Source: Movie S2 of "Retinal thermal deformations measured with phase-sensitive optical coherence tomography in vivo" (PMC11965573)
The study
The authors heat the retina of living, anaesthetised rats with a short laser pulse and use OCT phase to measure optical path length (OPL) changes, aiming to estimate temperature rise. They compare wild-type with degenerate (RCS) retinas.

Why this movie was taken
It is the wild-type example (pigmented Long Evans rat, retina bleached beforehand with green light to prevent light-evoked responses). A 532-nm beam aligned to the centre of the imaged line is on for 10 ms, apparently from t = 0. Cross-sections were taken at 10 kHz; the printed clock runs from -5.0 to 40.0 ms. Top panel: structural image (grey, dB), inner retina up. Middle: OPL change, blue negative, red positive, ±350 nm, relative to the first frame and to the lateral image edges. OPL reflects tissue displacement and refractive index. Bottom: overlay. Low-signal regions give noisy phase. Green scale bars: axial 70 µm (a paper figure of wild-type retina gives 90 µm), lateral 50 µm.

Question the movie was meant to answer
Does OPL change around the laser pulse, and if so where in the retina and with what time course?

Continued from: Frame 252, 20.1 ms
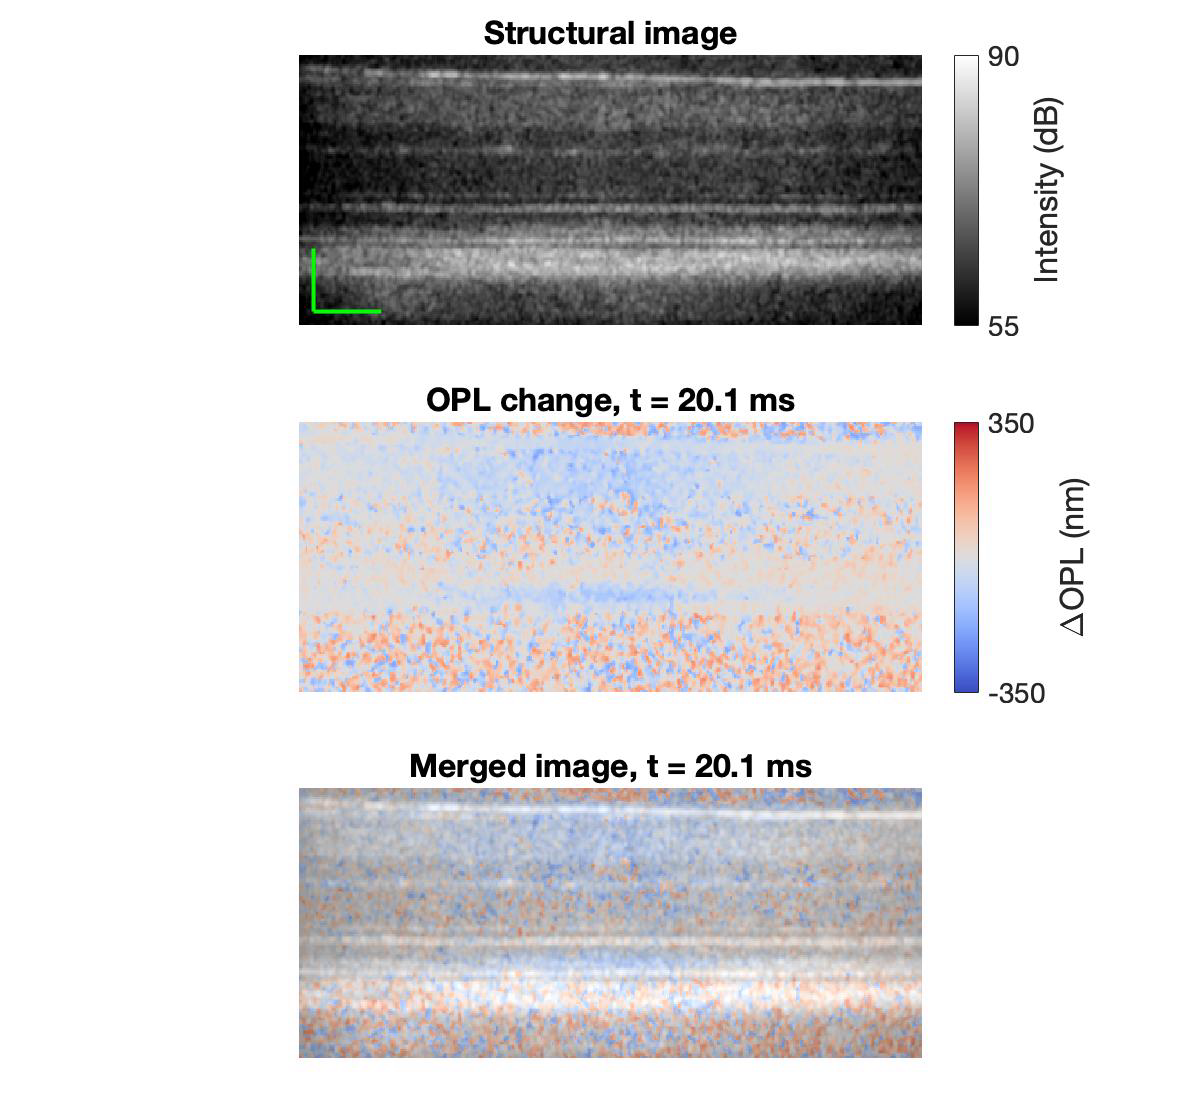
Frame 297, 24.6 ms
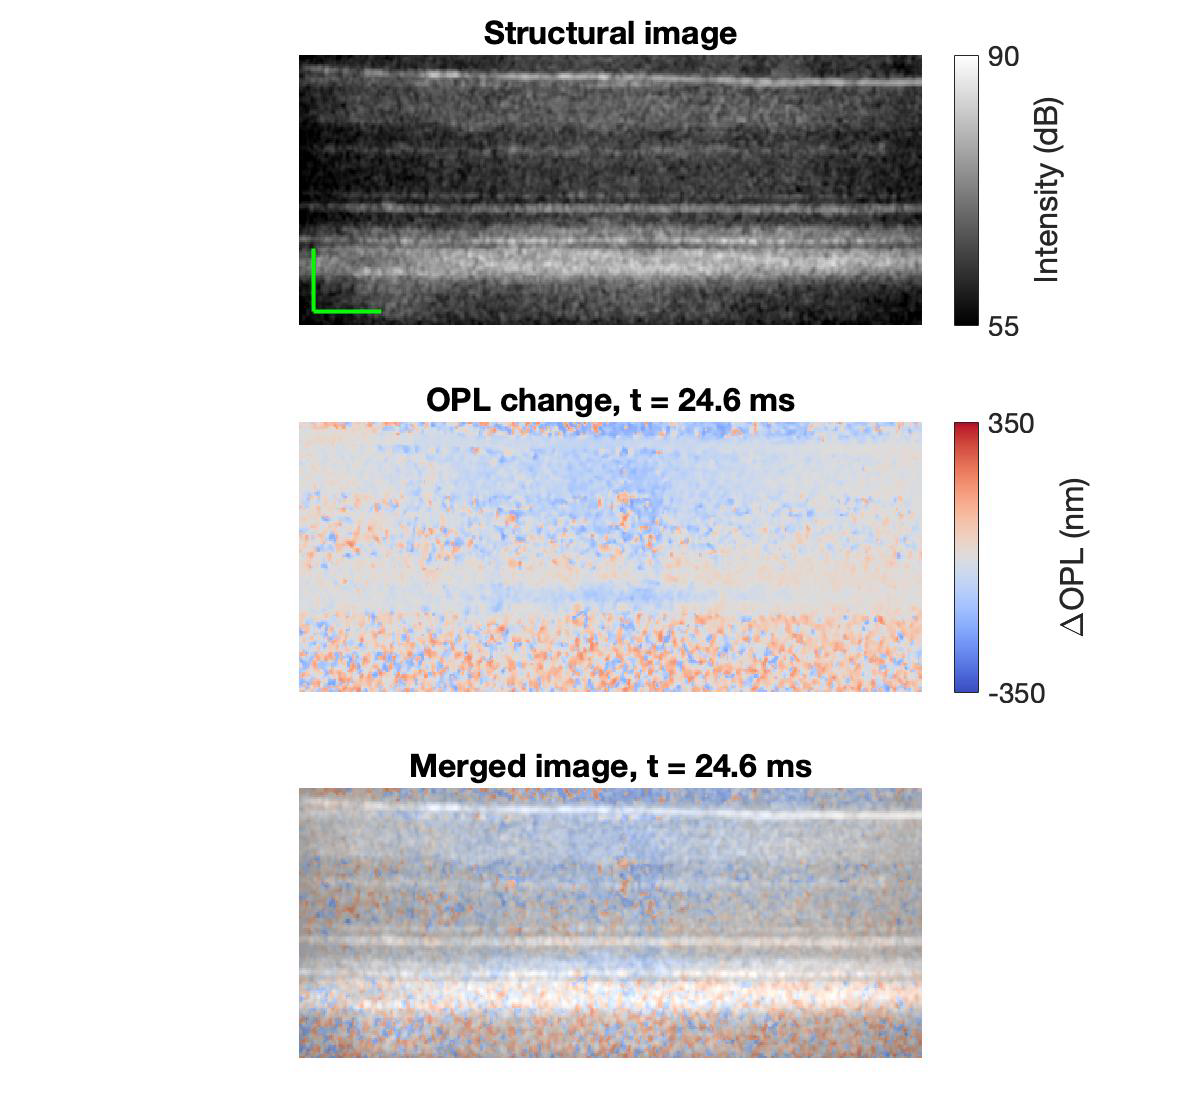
The outer retina goes on losing heat, ever more slowly. Over these 4.5 ms the negative path change at the outer-segment tips and RPE contact eases from about 100 to about 85 nm. The band looks flatter but not clearly wider, as expected when a smoothed warm zone drains.

The inner plexiform layer has now reached its largest shift so far, about 80–90 nm, as strong as the outer response. It has climbed since about 12 ms, and the climb levelled off at roughly 23 ms, some 13 ms after the laser stopped. Heat needs about that long to spread through the neural retina, so delayed warming fits, but so does slow mechanical relaxation.

A finer disturbance is added to it. From about 22.4 ms a small, mixed-sign patch with positive values recurs at the inner plexiform/inner nuclear border, near the suspected capillary, and a thin negative column runs beneath it toward the photoreceptors. Both resemble disturbances seen here before the pulse. Red cells delay light more than plasma, so a changed cell–plasma arrangement could alter the path to everything below. The column is probably blood flow rather than heating, and may exaggerate the central nuclear-layer shift.

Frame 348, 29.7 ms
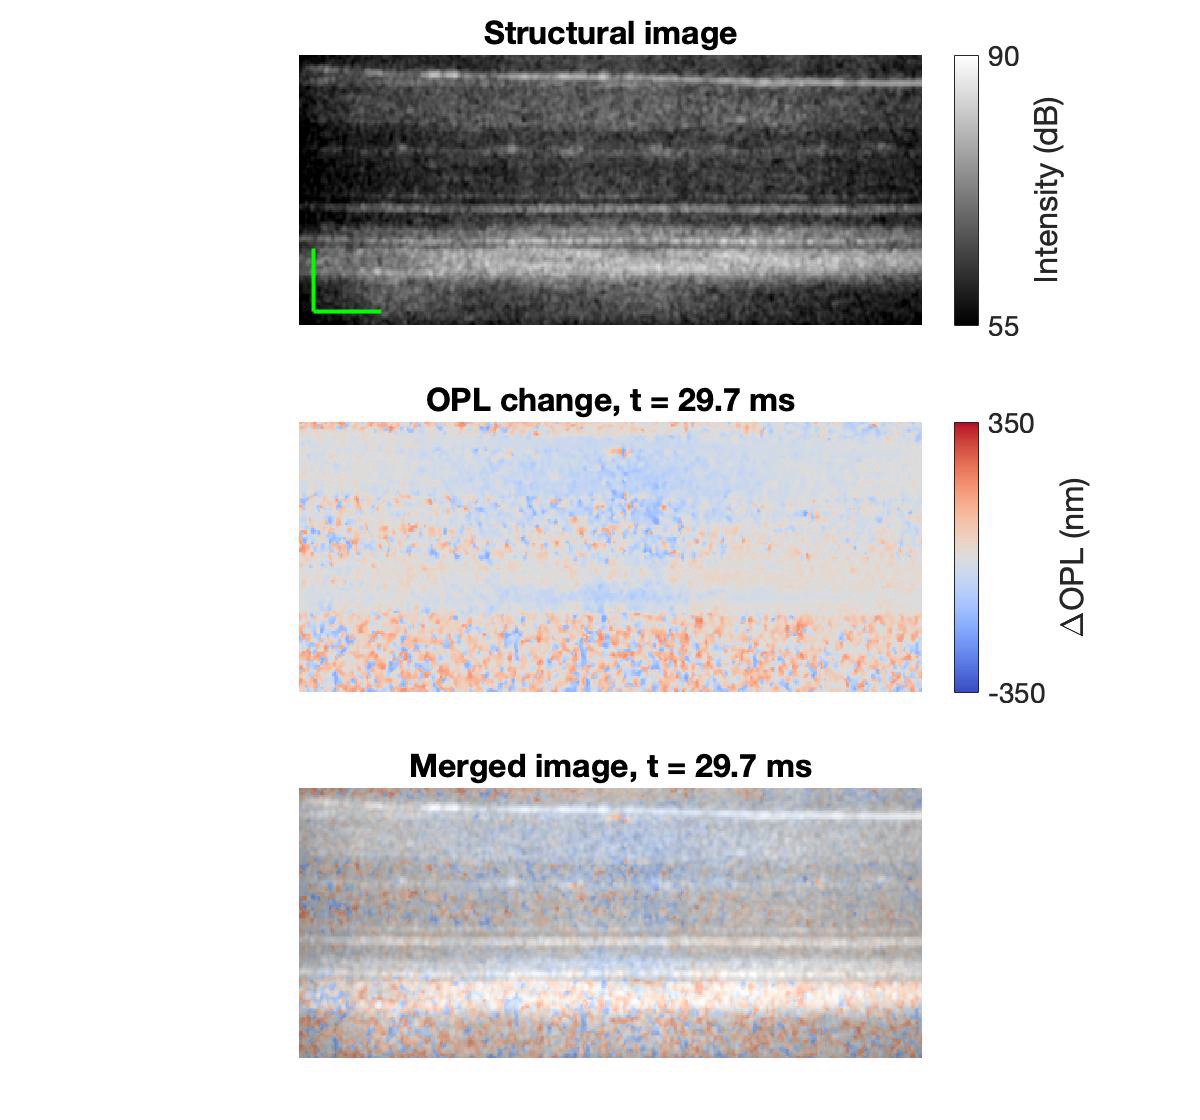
The outer retina is still shedding its last heat. The negative path change at the outer-segment tips and RPE contact eases to about 65 nm over these 5 ms, without clear broadening, as expected while a smoothed warm zone drains.

The inner plexiform layer has now begun to recover as well, its negative shift above the beam easing from about 90 to about 70 nm, more than its millisecond flicker of a few nanometres. The path between it and the inner/outer segment junction shortens back from about 85 to about 70 nm. The inner response thus rises and falls some 13 ms behind the outer one, which delayed warming or slow mechanical relaxation could each produce.

Blood flow probably explains the finer changes. The mixed-sign patch at the inner plexiform/inner nuclear border fades, and a bright spot returns there briefly near 27 ms, fitting another red cell. The outer plexiform band is beaded with bright spots across the line, as it was near 17 and 21 ms. The spots recur at the same places, which fits capillaries of the deep plexus cut across, since that plexus lies there in rats (PMC6034000); changing speckle adds to their flicker.

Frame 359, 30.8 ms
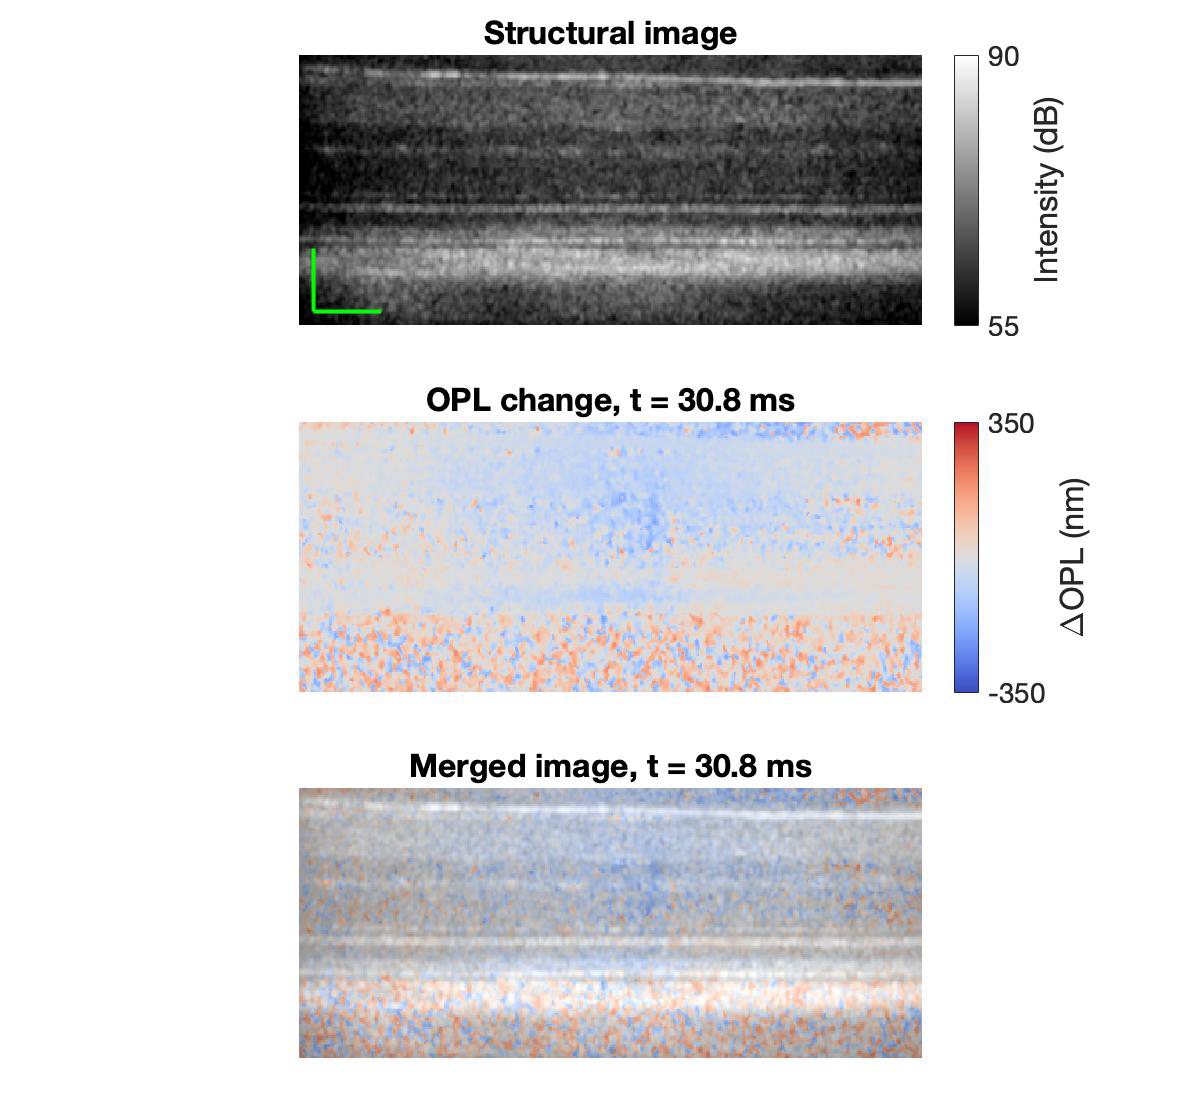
The outer retina has almost stopped changing. The negative path change at the outer-segment tips and RPE contact stays near 65–70 nm, as expected when the little remaining heat drains slowly over a broad zone.

The inner retina gives a clearer reading. Mixed-sign noise in the nuclear layers thins for about 1 ms, as it has at intervals throughout, while some of the beads along the outer plexiform band dim; slight tissue jitter changing the speckle could do both.

With less noise, a negative shift of several tens of nanometres shows from the inner plexiform layer into the photoreceptor nuclei. Away from the midline column it fades before the probable external limiting membrane, so the path probably lengthens within the outer nuclear layer, through residual warming or slow mechanical relaxation. The narrow column itself is stronger and carries on through the external limiting membrane toward the inner/outer segment junction. It did so before the pulse too, so blood in an overlying capillary explains it better than heat.

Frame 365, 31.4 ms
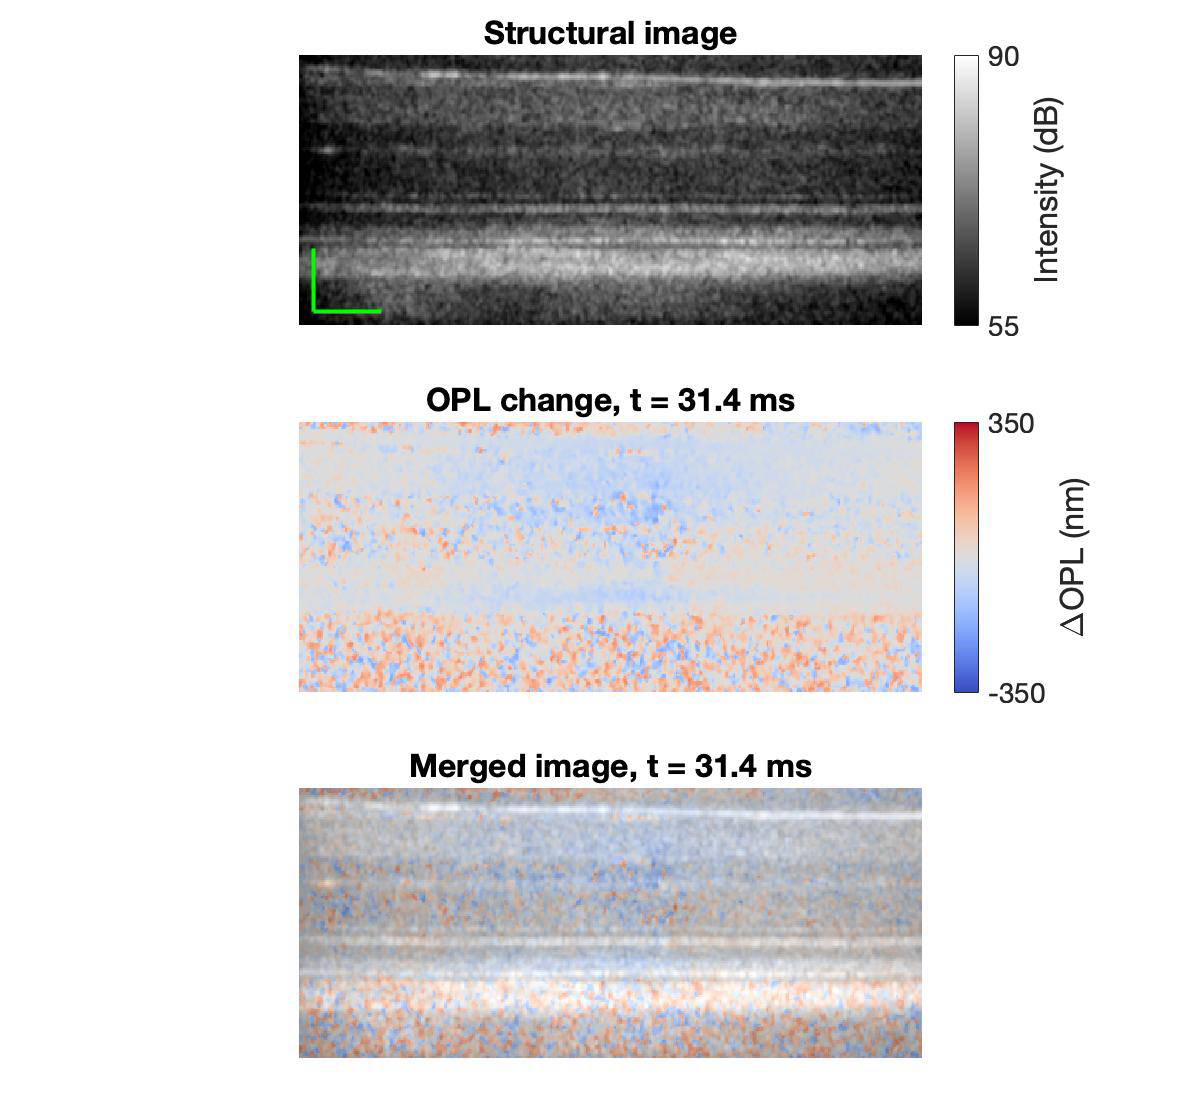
The outer retina is at a near-standstill: the negative path change at the outer-segment tips and RPE contact stays near 65–70 nm with the same width. Too little heat drains in 0.6 ms to stand out from the flicker.

The nuclear layers lose the clarity they had briefly gained. From about 31.1 ms mixed-sign noise returns beneath the inner plexiform layer at the centre and one flank, while the other flank becomes quieter. So quick and uneven a reversal fits small tissue jitter or local blood flow, not a lasting change in the cells.

The central negative shift persists in the inner plexiform and upper nuclear layers, but noise now breaks it up in the photoreceptor nuclei, so where the path lengthens is again uncertain. An isolated bright spot appears in the outer plexiform band near one edge for about half a millisecond; a red cell passing through a deep capillary at the 1–2 mm/s typical there in rats (PMC10622421) would move less than a micrometre in that time, so changing speckle is at least as likely as a single cell.

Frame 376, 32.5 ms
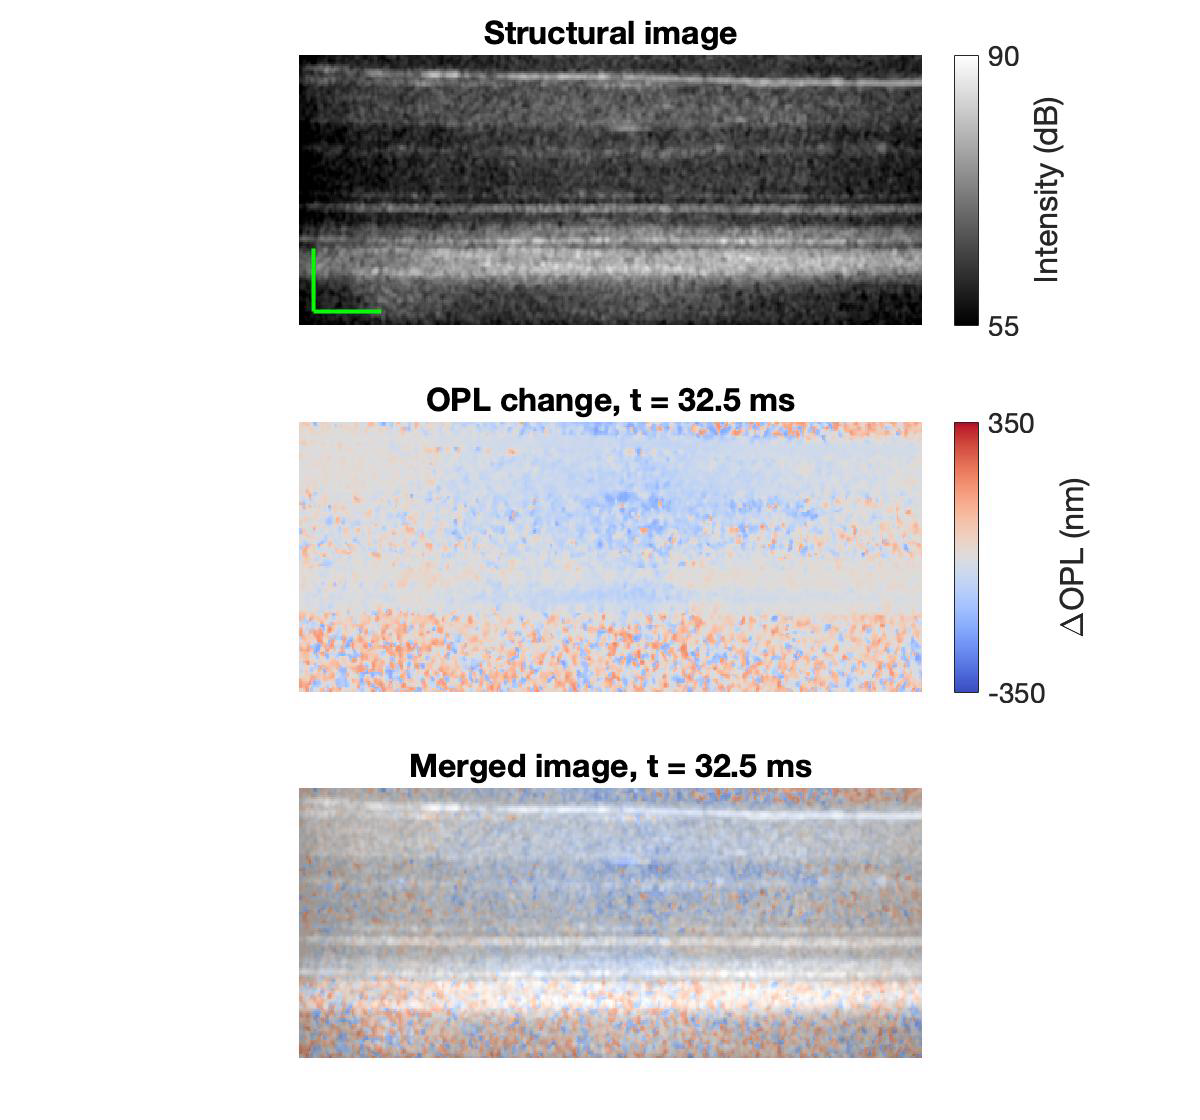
The outer retina is still at its near-standstill, with the negative path change at the outer-segment tips and RPE contact holding near 50-70 nm. One millisecond of slow heat drainage is too little to see.

The inner retina again shows a central negative shift of several tens of nanometres running from the inner plexiform layer into the photoreceptor nuclei, as positive noise thins mainly at the centre and one flank. It fades before the probable external limiting membrane, which again suggests that the path lengthens within the outer nuclear layer, through residual warming or slow mechanical relaxation. The bright spot at the inner plexiform/inner nuclear border has returned with a more negative patch around it. A red cell there could disturb the phase below, but cannot explain the shift in the inner plexiform layer above.

The isolated outer plexiform spot has gone within about 1 ms, quick for a red cell at typical capillary speed, so I now think changing speckle from slight tissue jitter is at least as likely.

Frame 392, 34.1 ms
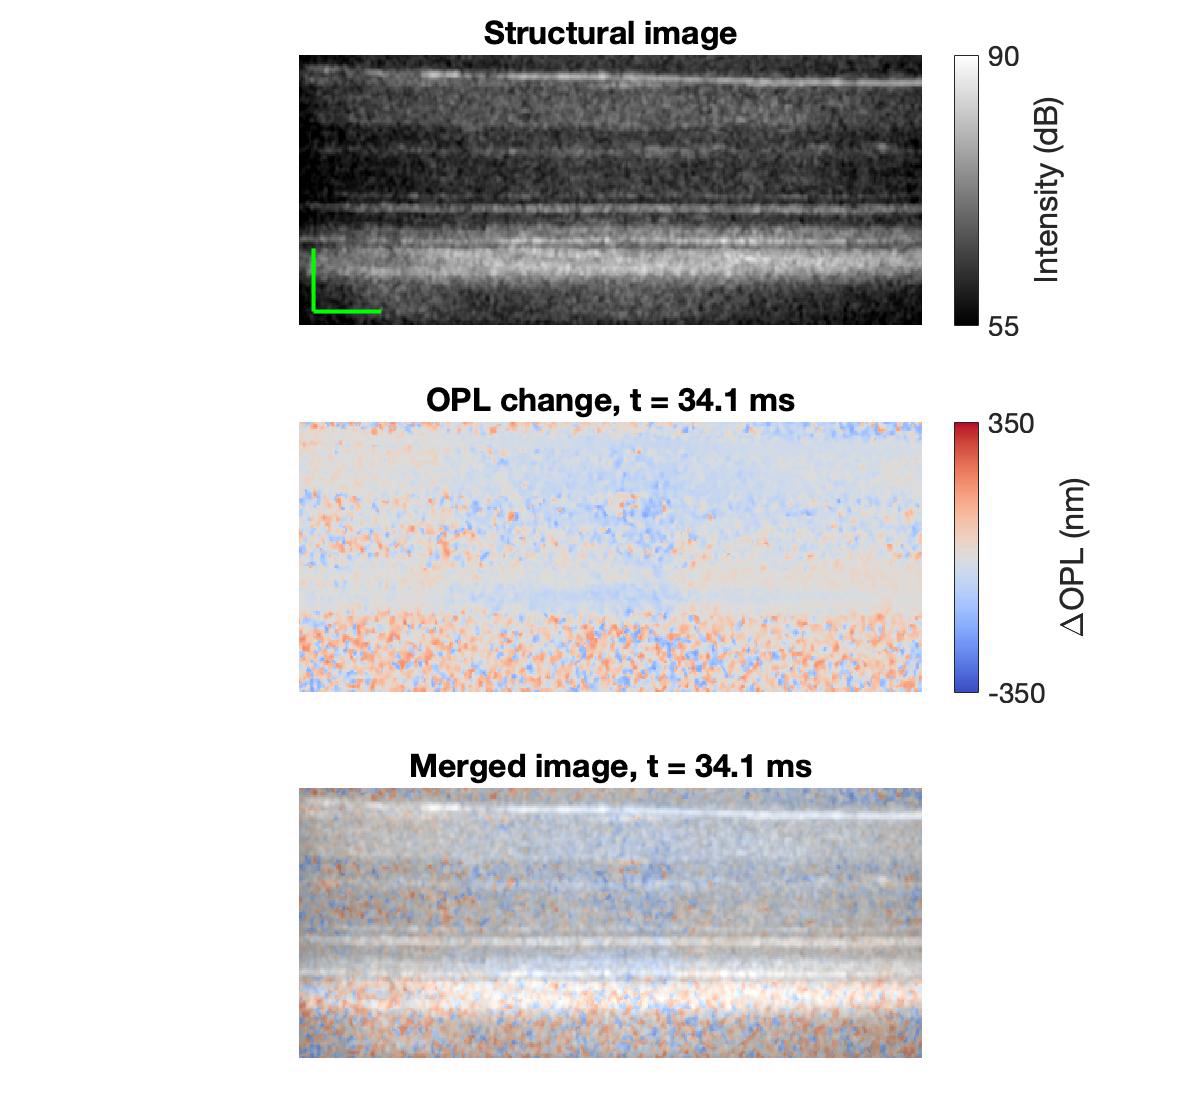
The outer retina stays at its near-standstill, with the path change at the outer-segment tips and RPE contact still near 60–65 nm, so any further heat loss over 1.6 ms is lost in the flicker.

The suspected capillary at the inner plexiform/inner nuclear border changes faster. Its bright spot fades by about 33.3 ms, and the negative patch there gives way to a small positive one that persists. A red cell has probably moved on. Phase now compares different scatterers from those at the start, so the sign flip need not mean tissue movement. The negative column below survives the spot's disappearance, so a single passing cell does not explain it. Because the column was already there before the pulse, heating does not explain it either; continuing flow in the overlying vessel is likelier.

The inner plexiform shift weakens slightly and becomes lopsided, receding on one flank while remaining on the other. Heat cannot redistribute that far in about 1 ms, so slight non-uniform tissue motion is probably added to the lasting central shift.

